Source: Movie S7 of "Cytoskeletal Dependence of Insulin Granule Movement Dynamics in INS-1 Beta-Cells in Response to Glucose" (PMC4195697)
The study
The authors film fluorescent insulin granules close to the plasma membrane of cultured INS-1 pancreatic beta-cells, in low and high glucose, and use drugs against actin or microtubules to test what each cytoskeleton does in granule movement.

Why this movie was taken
It belongs to the actin perturbation experiments. The cells were treated with cytochalasin D (2 µM, 30 min before imaging or stimulation), used to depolymerise actin filaments. Bright spots are insulin granules labelled with proinsulin-eGFP; actin and microtubules are not labelled. Live TIRF imaging at 37°C shows only about the 150 nm nearest the coverslip-side membrane. Left panel: low glucose (2.8 mM). Right panel: high glucose (20 mM; cells were imaged 3-20 min after glucose addition). The panels appear to show different cells. Acquired at 19 frames per second (about 52 ms apart), playback stated as 5x real time; it is unsure whether every acquired frame is in the file. No clock or scale bar is visible.

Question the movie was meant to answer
How do insulin granules near the membrane move in cytochalasin D-treated cells in low and in high glucose?

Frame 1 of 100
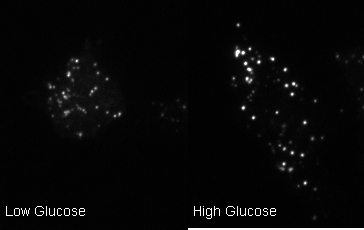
Insulin granules sit just inside the plasma membrane of these INS-1 beta-cells, carrying proinsulin-eGFP as cargo. In beta-cells generally, microtubule motors haul granules over long distances, while a cortical actin web both restrains them and supports short-range, myosin-driven movement and tethering near the membrane. Glucose metabolism raises ATP, closes K-ATP channels and lets calcium in, which drives SNARE-mediated fusion; glucose also remodels cortical actin. Cytochalasin D caps filament barbed ends and should have weakened that web, so the experiment asks how granules move without it, at rest and when stimulated.

At this moment both cells still hold a membrane-proximal pool, so actin disruption has not emptied this zone. The low-glucose cell carries many small, fairly dim granules, often in clusters or short rows, over a rounded footprint. The high-glucose cell carries brighter, mostly well-separated granules along an elongated footprint, with a few tight clusters at one end. Faint granules beside bright ones probably lie deeper in the evanescent field or hold less eGFP. Because these appear to be different cells, the contrast cannot be credited to glucose. One frame also cannot tell tethered granules from moving ones; the coming frames must show that.

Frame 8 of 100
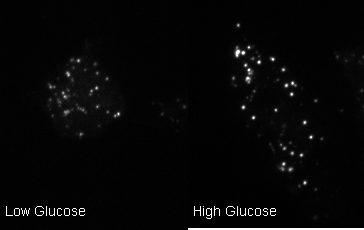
Most granules in both cells keep their positions over this short interval (about 0.4 s if every acquired frame is present), so much of the membrane-proximal pool stays confined despite cytochalasin D. Membrane tethering, residual actin or crowding could all hold it there.

The clear exception is in the low-glucose cell. One of two small, dim granules just below the apex holds still for about three frames, then leaves its partner and glides some three granule widths across the footprint within about five frames. Its partner and the bright apex granules do not go with it. So smooth a one-way start looks more like a motor pulling on a cytoskeletal track than free diffusion, though no track is labelled. Elsewhere in this cell, shifts are small, including a central pair moving apart.

In the high-glucose cell, a few granules creep sideways by about their own diameter or less. One initially dim granule in the lower half shifts slightly, brightens within a few frames and stays bright. It probably moved closer to the membrane. Fusion-pore opening could also brighten eGFP by neutralising the acidic lumen, but no spreading or loss of cargo follows. In an upper cluster, two touching granules become one bright and one dimmer, displaced spot, probably as one slid sideways and deeper.

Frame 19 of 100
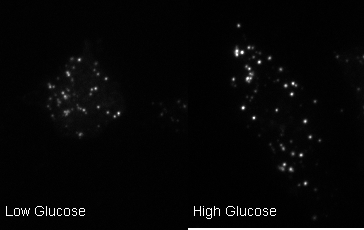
The travelling granule in the low-glucose cell keeps going and crosses the footprint. It pauses briefly, moves on along a gently curved path, pauses again, and by now lies beside the granules of the opposite flank. Since it set off it has covered six to seven granule widths in about 0.8 s (if no frames were dropped), without turning back and while its neighbours stayed put. Such stop-and-go, one-way travel fits a motor on a microtubule running parallel to the membrane; granule runs of this kind have been seen by TIRF in other work (PMC9305484). Here the track is inferred. Cytochalasin D has therefore not abolished long runs near the membrane, even in low glucose.

In the high-glucose cell, confinement gives way only in short steps. Two neighbouring granules along its upper flank creep, then both shift obliquely inward by most of a granule's width within the same couple of frames. Both end dimmer, probably because they also moved slightly deeper. Nearby granules hold still, so this is not drift of the whole cell. A shared local pull or rearrangement of the cortex or microtubules is possible, as is coincidence.

Other granules creep or jiggle near their positions. No granule in either cell disappears with a clear spreading flash, so nothing here demonstrates cargo release.

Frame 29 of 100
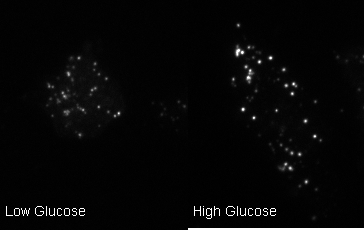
Granules in the high-glucose cell keep switching between confinement and short displacement, and neighbours do so independently. On the lower outer flank, one bright granule holds still for about half this interval (roughly 0.5 s if no frames were dropped), makes a small move, then steps about a granule's width toward a dim neighbour that shifts only slightly. This could be a brief motor pull or release from a tether; one step cannot distinguish them. Near the lower flank, one of two adjacent granules instead slides away from its partner over the first half, then stays put.

The two upper-flank granules that had stepped inward and dimmed now brighten again, and one creeps back outward by most of a granule's width. They are probably nearer the membrane once more, so that earlier move looks more like a reversible excursion than committed inward transport.

Low-glucose granules mostly make smaller shifts. No clear fusion flash or long run appears in either cell.

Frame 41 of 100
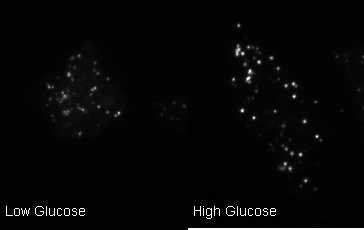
Inward transport of one upper-flank granule in the high-glucose cell now looks more sustained than the earlier single steps. It drifts only slightly at first, then moves inward over several consecutive frames, ending more than a granule's width away and somewhat dimmer. Such a persistent, one-way slide despite cytochalasin D is compatible with a microtubule motor, but diffusion after loosening from a tether could also produce it, and microtubules are not labelled.

Nearby, a bright granule jumps away from a neighbouring pair early in the interval and then nearly holds its new position, as if recaptured. The outer-flank granule that had stepped toward its dim neighbour wobbles back and forth by about half its width, suggesting a loose tether or cage.

Granules also exchange with depth: a diffuse one emerges in the lower footprint, probably rising toward the membrane, while a dim one at the lower tip fades without a flash, more like withdrawal than fusion. The low-glucose cell again shows mainly small shifts.

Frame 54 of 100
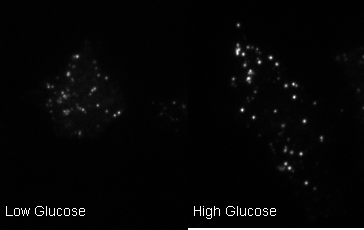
Granules in the high-glucose cell keep making quick hops between confined positions. The upper-flank granule that had been sliding does not go back: within the first few frames it moves on by another one to two granule widths along the flank, brightens and holds there, near its bright neighbour. It now lies three to four widths from where it began, and its old site is empty. That strengthens the case for transport or escape from one confinement site followed by capture at another; a motor or a loosened tether could each do this.

Two other hops end beside another granule. The outer-flank granule covers about its own width within the first two frames, then stays close beside its dim neighbour. In the lower footprint, a dim granule closes on its partner just as quickly, and the two nearly overlap. Fast entry followed by holding suggests brief release or pull, then recapture; closeness alone does not show granule-granule fusion. Beside the bright granule near the lower tip, a small granule instead slides away by about two widths, fades as it goes and is gone within three or four frames. Without a flash, withdrawal from the membrane is more likely than fusion.

In the low-glucose cell, two apex granules converge until nearly touching, and a dim granule on the flank appears to move a few widths along the margin to join another pair, though identities there are less certain.

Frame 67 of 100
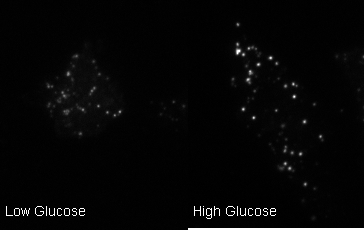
Granules in both cells now mostly change depth and loosen recent pairings, while much of the pool stays confined. In the high-glucose cell, one granule above an upper cluster fades over the first half and remains visible as a dim, slightly displaced spot. No flash precedes this, so it probably withdrew a little from the membrane. In the low-glucose cell, the brighter apex granule dims faster, late in the interval, without a visible cargo cloud; a small retreat is likely, though sparse views could miss a brief fusion event.

The outer-flank granule slides about half its width from its dim neighbour, and the nearly overlapped lower pair separates into two spots. This weakens my suggestion of recapture: these look like transient encounters within loose cages, and the lower pair had not fused. An upper-flank granule creeps slightly, then steps about its own width in the last moments. Intermittent hops therefore persist after cytochalasin D, whether driven by motors or loosened tethers.

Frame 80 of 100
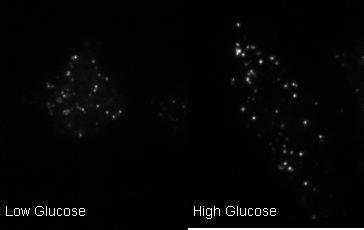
Granules keep rearranging within local neighbourhoods, and clusters loosen in both cells while most of the pool stays confined. In the high-glucose cell, a bright granule below the upper flank creeps outward by about its own width, covering much of that distance in the first third of the interval. Nearby, a tight upper cluster opens into several separate granules. Such dispersal suggests that its members were crowded or loosely tethered rather than fused together. The solitary mid-footprint granule only shifts back and forth, while the outer-flank granule and its dim neighbour hold their spacing.

Depth exchange continues. At the lower tip, a diffuse granule becomes brighter and sharper, probably nearing the membrane. In the low-glucose cell, the apex is bright again early on, supporting reversible retreat of that granule rather than fusion, although a close neighbour could have replaced it. Its central row also breaks up as granules shift by about a width. Thus short moves occur in low glucose too; diffusion or unlabelled microtubule motors could drive them.

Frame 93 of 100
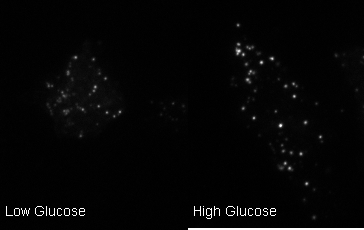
One insulin granule in the high-glucose cell has arrived abruptly at the membrane or begun to open there. A dim, diffuse granule in the middle of the lower footprint is replaced within two frames (about 0.1 s if none were dropped) by the cell's brightest spot, centred about a granule's width away. In the single frame between, it is already brighter and already on its way, and its signal ends up at least sixfold higher. It then stays nearly in place for the rest of the interval. Rapid approach through the evanescent field followed by tethering fits the sideways shift, the fast onset and the hold. Because eGFP is partly quenched by acid, a fusion pore that neutralised the lumen while retaining cargo is a serious alternative. No spreading cloud or large loss of signal is visible, so insulin release is not demonstrated; the spot's centre is saturated, which would hide a modest loss.

Elsewhere in this cell, one upper-flank granule dims, recovers, then fades again beside a steady neighbour, consistent with repeated small depth excursions. A granule at the opposite margin also fades late in the interval without a flash, probably by withdrawing. An upper pair resolves into three spots. Low-glucose granules make only small local shifts.

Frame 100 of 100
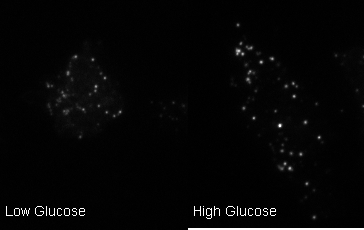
The newly bright granule in the high-glucose cell remains captured at the membrane: over these last seven frames (about 0.4 s if none were dropped) it stays compact and bright, shifting only slightly. Continued cargo retention argues against rapid full release, but tethering and a narrow, cargo-retaining fusion pore both remain possible.

Other granules continue to move within small neighbourhoods. One above the upper cluster shifts by about half its width, and the outer-flank granule makes a smaller move beside its dim neighbour. The upper trio alternates between resolved and partly merged, so its earlier separation was not a lasting dispersal. Low-glucose granules show only slight shifts.

Across the movie, cytochalasin D leaves a largely confined membrane pool whose granules still hop, return and change depth in both cells, and a few leave their neighbourhoods. One crossed much of the low-glucose cell early on, and one in the high-glucose cell resettled several widths along its flank. Membrane tethers, residual actin or microtubules could sustain this mix; the long run points most to microtubule motors, which are not labelled. Granule signal falls by about 40% in both cells, probably through bleaching, so slow dimming alone does not show withdrawal. One cell per condition, with no untreated control here, cannot assign any difference to glucose or the drug.

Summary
Insulin granules near a beta-cell's membrane are held by tethers and a cortical actin web, while motors can move them. Cytochalasin D should weaken the actin. If no frames were dropped, the 100 frames cover about 5.2 s.

Both cells kept a membrane pool throughout, most of it confined. In the low-glucose cell, one dim granule left its partner below the apex and crossed to the opposite flank, six to seven granule widths, between frames 4 and 20 (0.2-1.0 s), then wobbled there. In the high-glucose cell, two upper-flank granules stepped together (by frame 19, about 0.9 s). One came back; the other moved on and by frame 44 (2.3 s) had resettled three to four widths along the flank. An outer-flank granule hopped beside a dim neighbour (by frame 43, 2.2 s). A small granule near the lower tip slid off and vanished (frames 42-45). Between frames 80 and 82 (4.2-4.3 s) a dim granule abruptly became the brightest spot and stayed. No clear cargo release appeared.

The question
Largely answered for these two cells. After cytochalasin D, most granules wobble in place, with intermittent hops of about one granule width, back-and-forth excursions and depth changes; a few go further, and one made a long one-way run in low glucose. Frames 1, 8, 19, 44 and 83 show this best. Typical motion was similar in the two cells: over ten frames, a median mean squared displacement of about 0.12 (low) and 0.13 (high) squared granule widths. The same measure gave about 0.03 and 0.07 in the paper's untreated movie, which suggests looser confinement after the drug, but that is one example cell per condition.

The movie cannot show whether glucose or actin loss caused any of this. It has one cell per condition, different starting granule distributions, no actin or microtubule label, and only a few seconds. Granule signal fell by about 40% in both cells, probably through bleaching, so slow fading is weak evidence of withdrawal.

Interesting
1. Long run (frames 4-20, low glucose). A dim granule crossed the footprint along a gently curved path with brief pauses, while neighbours stayed put. A motor on a microtubule parallel to the membrane is the likeliest cause; such runs have been reported by TIRF (PMC9305484). The run is clear, the track inferred. Imaging labelled microtubules, and adding nocodazole to cytochalasin D, would test it.

2. Abrupt brightening (frames 80-100, high glucose). A dim granule became at least sixfold brighter within two frames, shifted by about its own width and kept its signal. This could be fast arrival and tethering, or a narrow fusion pore neutralising the acidic lumen. The event is clear; the cause is uncertain, and the spot is saturated. A pH-insensitive cargo tag beside a pH-sensitive one, or brief ammonium chloride, would separate them.

3. Return to one site (lower tip, high glucose). A granule nearly vanished around frame 36, flickered back from about frame 58 at almost the same lateral position, and was brighter than at the start by frame 100. It may be bobbing on a flexible tether, or another granule may have reused a docking site. I am moderately confident of the return, less of identity. Photoconvertible cargo with variable-angle TIRF could test this.

